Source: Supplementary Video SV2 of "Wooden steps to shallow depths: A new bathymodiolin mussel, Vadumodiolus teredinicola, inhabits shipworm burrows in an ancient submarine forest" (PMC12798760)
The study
The authors describe a small marine mussel, Vadumodiolus teredinicola (family Mytilidae, subfamily Bathymodiolinae), collected by divers at 18–20 m depth off Alabama from natural wood and from bald cypress panels placed on the sea floor. They examine its anatomy, relationships, gill bacteria and way of life.

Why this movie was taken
It is part of the description of the living animal's behaviour, with the mussel taken out of the wood. Ordinary colour imaging; no stain, fluorescent marker or experimental treatment is described. The last frame shows one mussel on a black background, with a ruler and a paper label "NOA-6183H" at the top. The first frame is a plain olive-brown card with a white horizontal bar, whose meaning is not stated. The file may include more than one shot. Ruler units, frame interval, playback speed and duration are not given.

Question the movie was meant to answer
Does the living mussel move when out of the wood, and if so, how and with which parts of the body?

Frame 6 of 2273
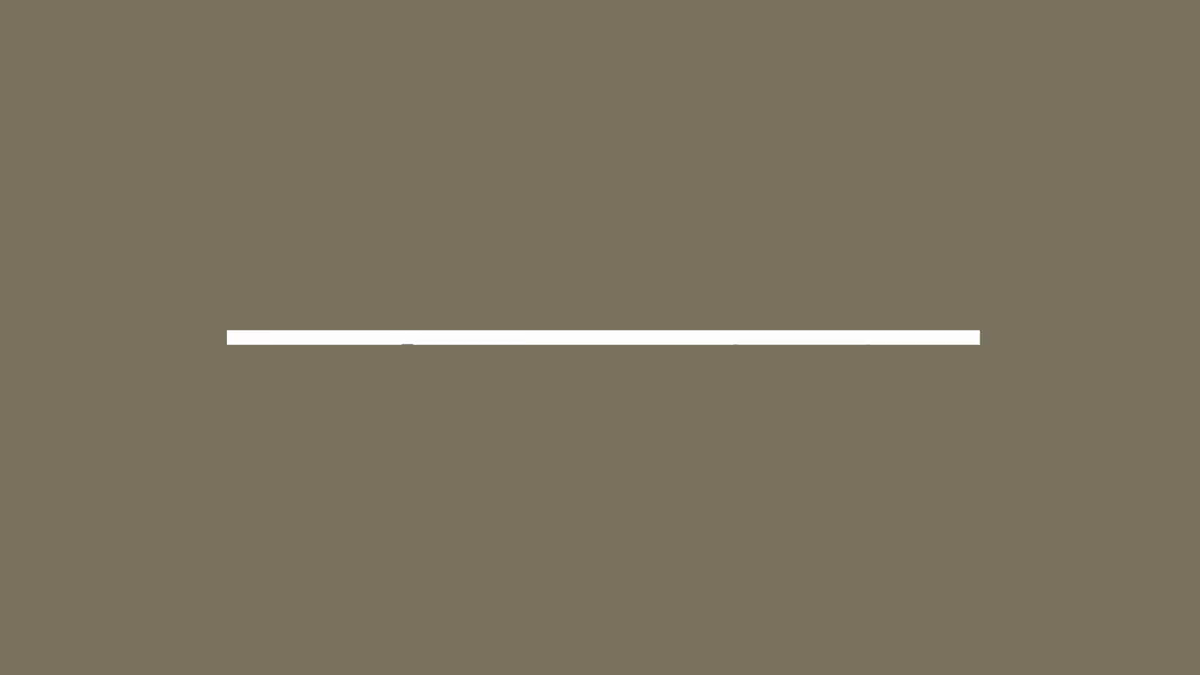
The system is a small living mussel, *Vadumodiolus teredinicola*, taken out of the wood it was collected from, and the question is whether it can move itself. In mussels generally, two hinged valves enclose the mantle, gills and a muscular foot. Adductor muscles close the valves against the elastic ligament, and when they relax the valves gape and the foot can come out. Blood and muscle share the work of extending it: in a freshwater mussel, extension starts as the foot muscle relaxes, a valve then traps blood in the foot, and retraction starts when that valve opens and the retractors shorten (PMC6361212). Transverse and circular fibres can also squeeze a foot longer. The foot probes and grips with its tip, and then the retractor muscles drag the shell up to the anchor. The same foot also secretes byssal threads, so it can both move and moor the animal. Gill cilia drive water through the mantle cavity for breathing and feeding, and in bathymodioline relatives often supply gill bacteria as well. For an animal living in wood, a mobile foot would probably help it settle into crevices or borings and change position as the wood decays.

The mussel's present state is unknown, because this frame is only a title card with a plain bar and no animal. Whether it is gaping, extending its foot or crawling must wait for the live footage.

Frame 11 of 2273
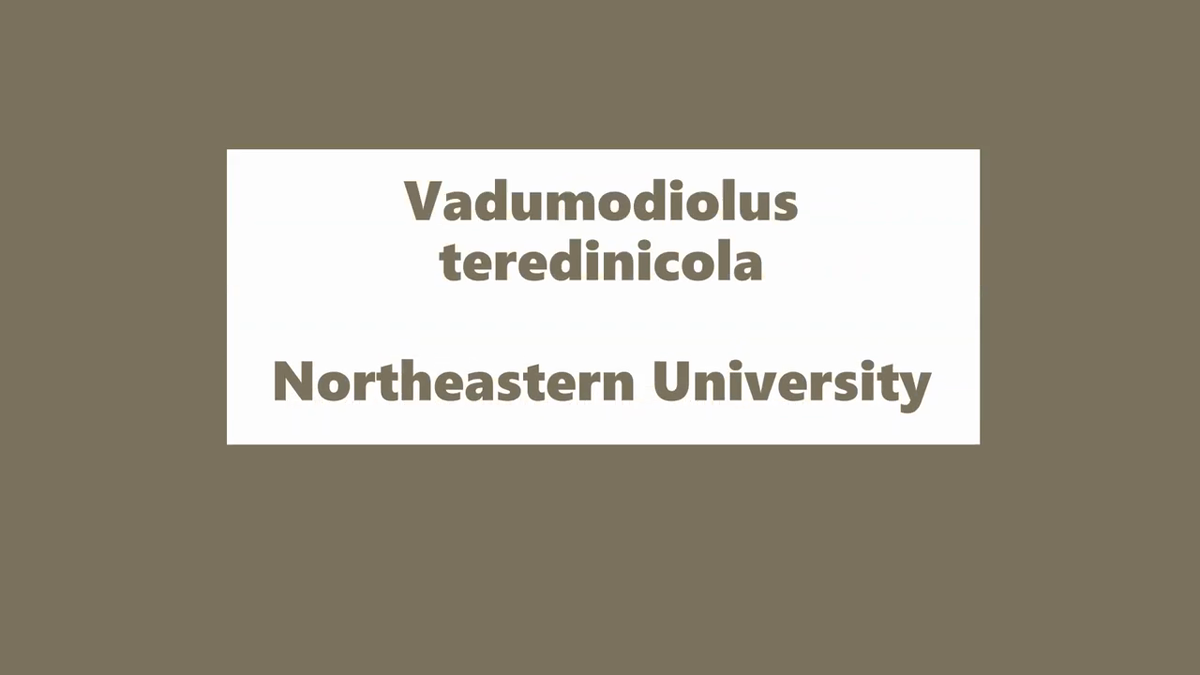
The mussel has still not appeared, so nothing can be said yet about its valves, foot or movement. The title card has simply opened to name *Vadumodiolus teredinicola* and Northeastern University, which confirms the species and shows that the bar in the earlier note was the opening edge of this title panel, not a scale or any part of the animal.

The name itself carries a biological hint: "teredinicola" means roughly "dweller with *Teredo*", the shipworms, wood-boring bivalves that leave tunnels in sunken timber. The mussel therefore probably lives in or around shipworm burrows, which would give it shelter without having to bore for itself. If so, a foot able to reach, grip and pull would be useful for finding and entering a tunnel, or for leaving one as the wood breaks down. That remains a guess until the living animal is shown.

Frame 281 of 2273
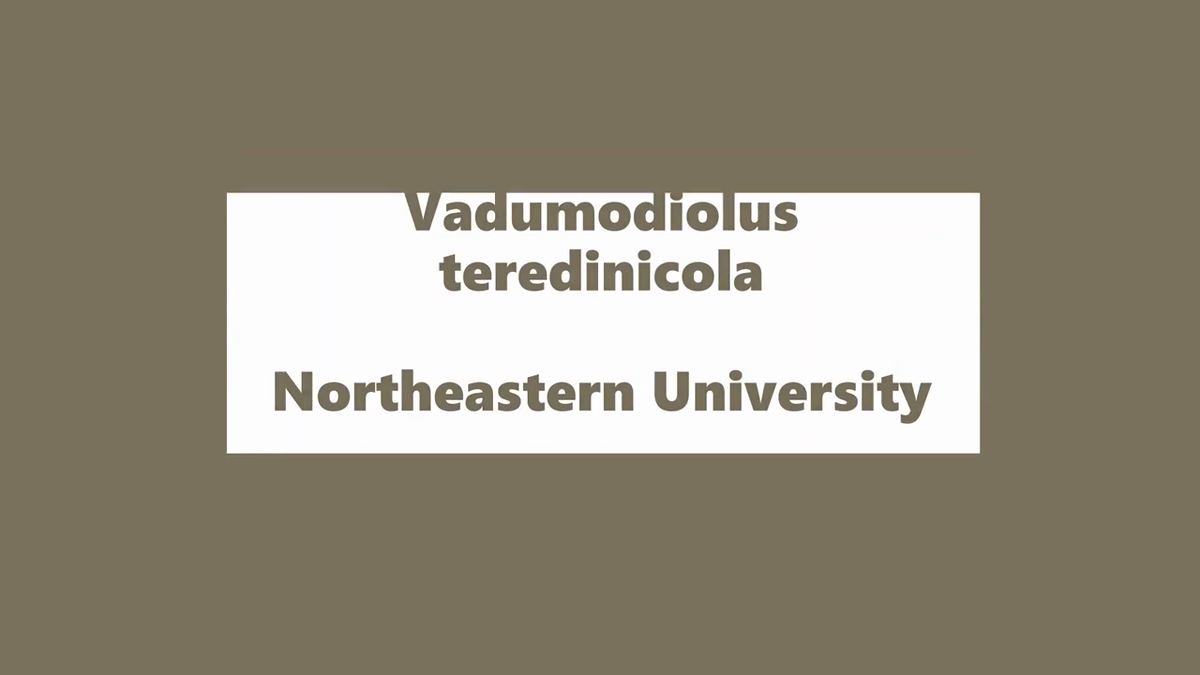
The mussel has still not come into view, so this interval tells us nothing about its valves, foot or movement. Only the title card changed, with the panel starting to close over the species name, which suggests that the live footage is about to begin. The roughly 270 frames that passed are title time and should not be counted as a period in which the animal sat still or stayed shut.

When the mussel appears, the order of events will matter most. If it crawls with its foot, the valves should part, the foot should reach out and hold, and only then should the shell move toward the held tip. A shell that shifts with no foot out would point instead to water movement, handling or a sudden valve closure.

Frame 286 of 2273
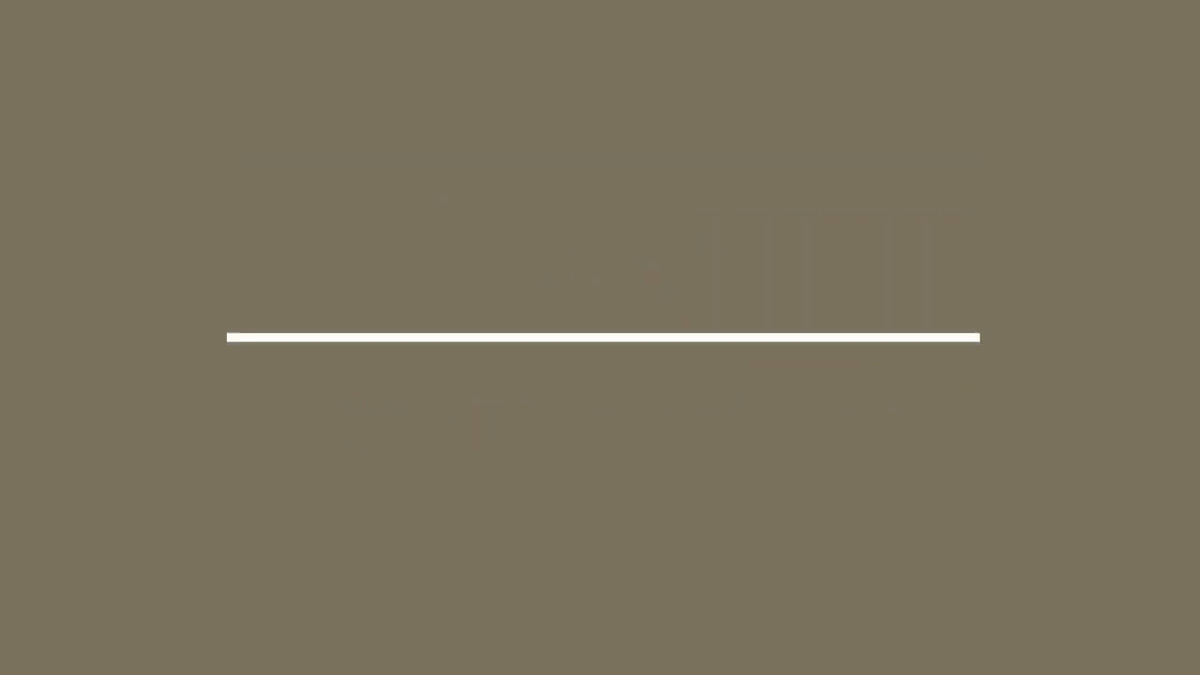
The mussel is still out of view, so its valves, foot and position remain unknown. The title panel has now closed completely over the species name, leaving only a thin bar, so these few frames carry no biological information and the animal's behaviour has to be read from the first live frame onward.

That first view will need care, because it gives a starting state rather than a response. A bivalve just removed from shelter or handled often holds its adductors contracted and its foot withdrawn for a while before it gapes and probes. If this mussel first appears with its foot already out, it had probably passed that guarded phase before this part of the recording. If it appears shut, that alone would not show that it is unable to move.

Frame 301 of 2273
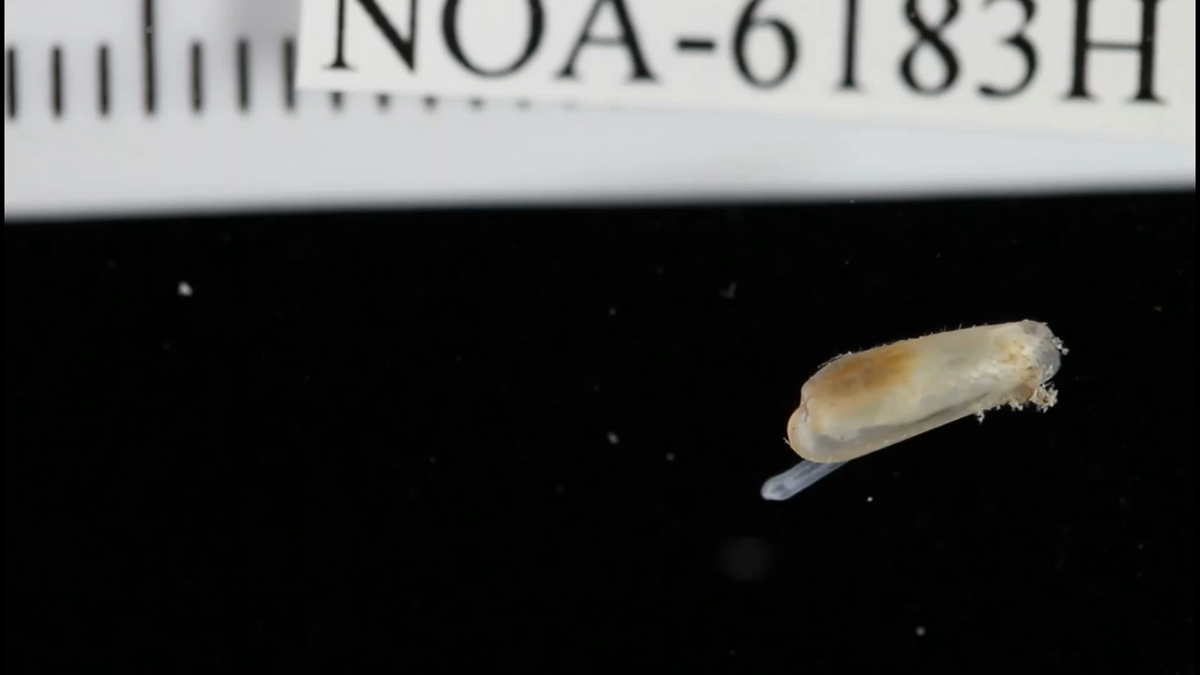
The mussel is active out of the wood: it enters the footage with its foot already out, so it had passed the guarded, shut phase before this shot began. The pale, translucent foot projects from the lower shell margin and reaches past the nearer end of the shell by a short distance. That end is probably anterior, since mytilids reach forward with the foot, and the opposite end, carrying bristly or clumped material, is probably posterior.

The foot's slender, straight form fits a muscular hydrostat lengthened by its transverse and circular muscles, with blood helping to stiffen it. The valves must be parted enough to let it through, so the adductors are at least partly relaxed. The brownish patch seen through the thin shell may be digestive gland, though shell colouring could look similar.

One view cannot show whether the foot is probing, gripping or withdrawing, and the shell has not yet been seen to move.

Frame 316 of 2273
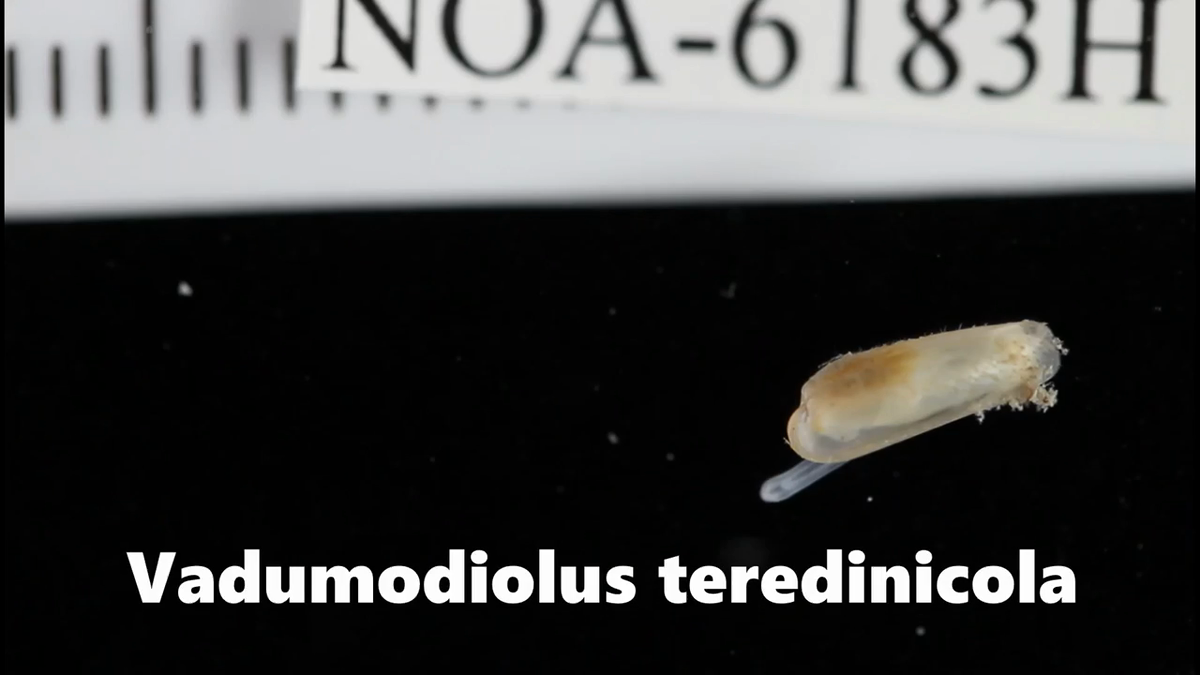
The mussel holds its foot extended over this short interval, with no crawling step yet: the foot keeps nearly the same length and direction beyond the probable anterior end, and the shell stays in place relative to the ruler and the specks around it. Any change at the foot tip is too slight to call extension or probing.

A steady foot with a still shell means the pedal retractors have not yet hauled the body forward. The foot's own muscles are probably keeping it stiff, either between reaching movements or while the tip rests against the surface. Whether the tip is gripping cannot be told until the shell is pulled toward it or the tip swings freely. Because the frame interval and playback speed are unknown, this stillness may be only a brief moment and does not count against motility.

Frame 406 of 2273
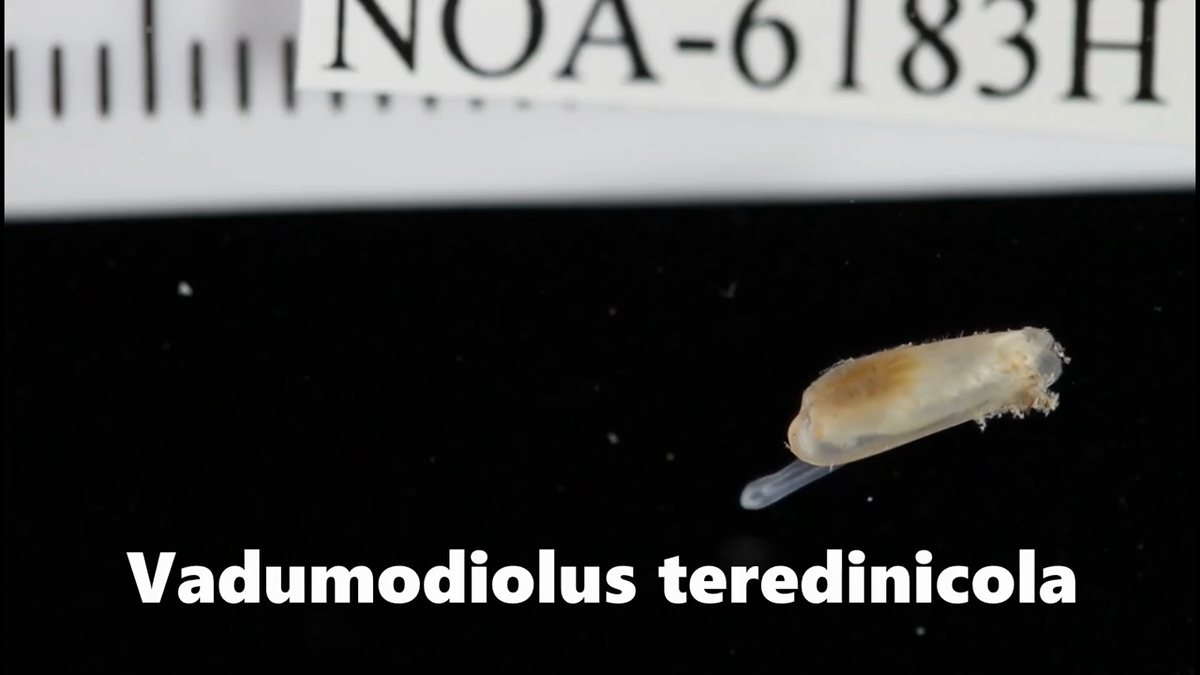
The mussel is now reaching: its foot lengthens slowly along the same line, carrying the tip farther past the probable anterior end while that end of the shell stays put. The advance is gradual and one-way, so it is true extension. The exposed foot does not become thinner as it lengthens, so simple squeezing by transverse and circular muscles cannot account for all of it. More foot must be sliding out of the shell, blood must be filling it, or both; in a freshwater mussel, blood trapped in the foot drives extension after the foot muscle relaxes (PMC6361212).

Late in the interval, after the foot has lengthened, the shell rocks slightly. Its posterior end dips and the lighting on the valve changes, while the anterior end barely moves, which fits a small tilt or roll rather than a step forward. An early, uneven pull by the pedal retractors, or the foot pressing on the surface, could cause this. The surrounding specks stay still, making a general water current less likely. The tip is still advancing and the shell has not closed on it, so a firm grip and haul are not yet shown.

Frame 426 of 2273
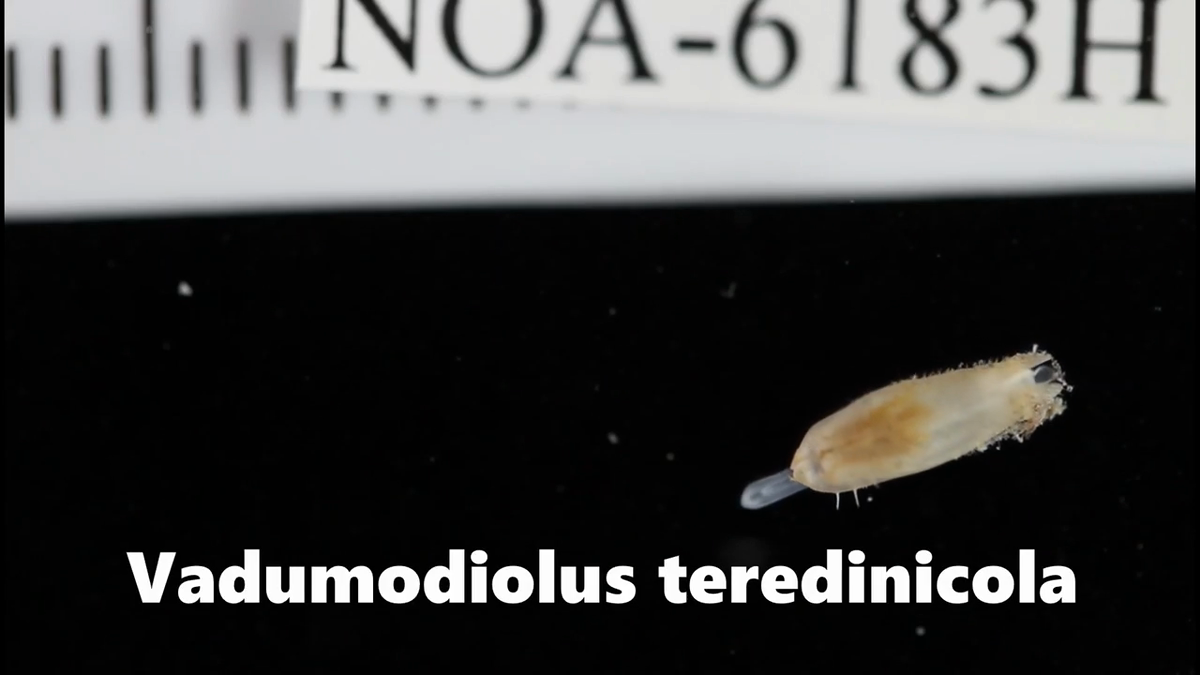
The mussel is righting itself: the shell rolls smoothly about its long axis, from lying on one side to a nearly back-up posture with the foot beneath its midline. The brown patch swings toward the middle of the view as more of the back turns up, and the emerging foot lines up with the anterior end. Less foot shows mainly because the shell now covers its base. The earlier "slight tilt" was the start of this roll.

The foot tip stays in place while the shell turns, which suggests it is gripping and that the pedal retractors are pulling unevenly against it. The anterior end has barely advanced, so this is reorientation, not yet a crawling step. It probably readies the animal for a straighter pull.

A dark opening appears at the posterior end, probably the exhalant siphon or a gape turned into view. Two fine projections exposed along the lower flank could be shell bristles or byssal threads.

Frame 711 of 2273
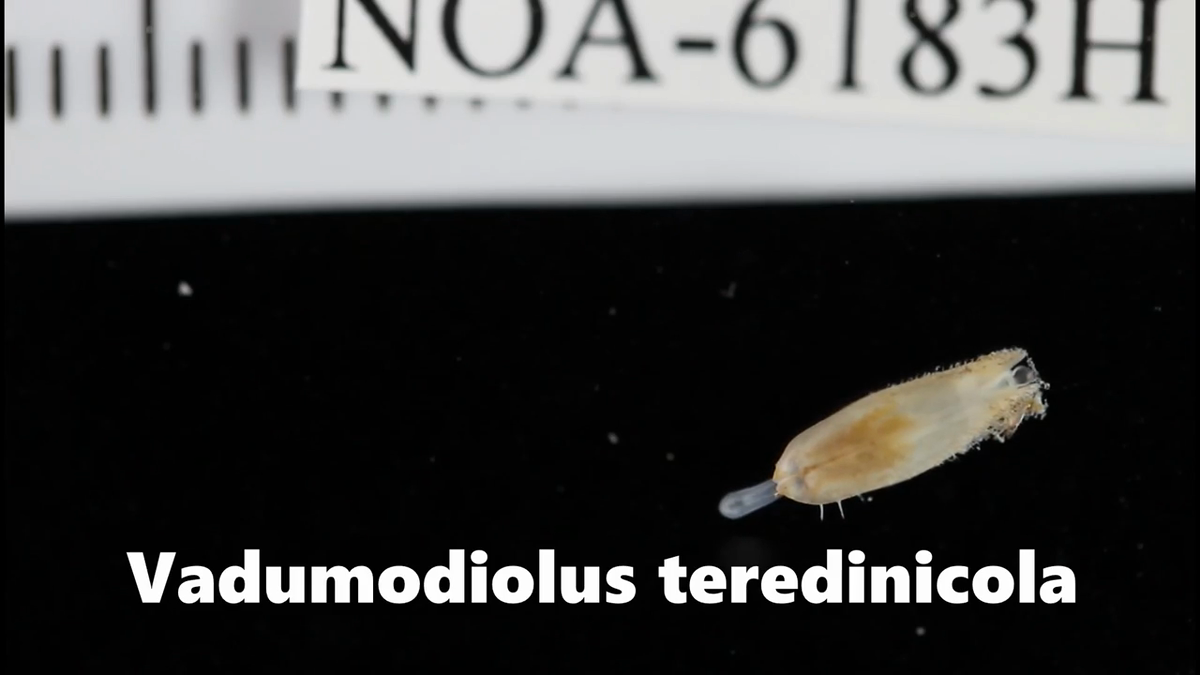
The mussel finishes its roll and completes a crawling step. The shell is drawn quickly toward the foot tip, which stays in place as the exposed foot shortens to a stub. A fixed tip with a moving shell confirms the grip suspected earlier, and fits pedal retractors hauling the body forward along its long axis.

After a brief pause, the foot slowly lengthens again along the same line. As it does, the shell slides back by about 60–70% of its gain, then holds nearly still while the tip goes on creeping to a position ahead of the old one. The lengthening foot may be pushing the poorly braced shell backward. Another possibility is elastic recoil: the clump at the posterior end is drawn out behind the shell after the pull, faint specks trail in line with it, and the clump settles back against the shell during the slip. Shipworm tunnel walls might reduce such slip, but that is a guess.

The shell keeps only a small net advance, and the foot is again extended for another pull. The two fine projections travel with the shell, so they are not tethering it to the substrate, which favours bristles or loose threads.

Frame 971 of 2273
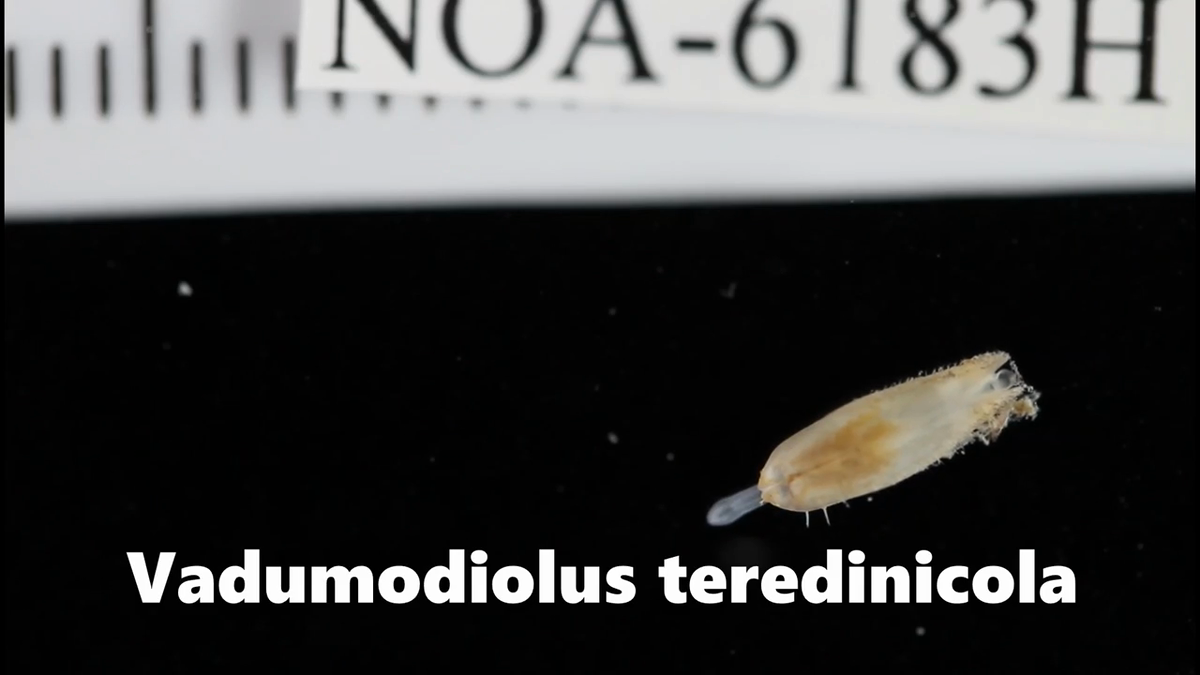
The mussel repeats its crawling cycle, so the earlier step was not a one-off. The foot first creeps a little farther forward while the shell holds still. The tip then stays fixed as the shell is drawn up to it by about 9% of its own length and the exposed foot shortens by about a third, again fitting anchorage at the tip and a pull by the pedal retractors.

After a pause, the foot lengthens without measurably thinning, which suggests that more foot is sliding out or filling with blood, beyond any squeeze by its own muscles. The shell slides back by roughly a third of its gain in two bouts with a rest between them, while the tip edges to a new forward position. That repeats the backward slip seen before. The posterior clump is again drawn out behind the shell after the pull, so both a pushing foot and an elastic tug from behind remain possible causes. So far in this cycle the gain exceeds the loss.

The posterior gape stays open during the pull, giving no sign that full valve closure drives the step. The fine projections again travel with the shell.

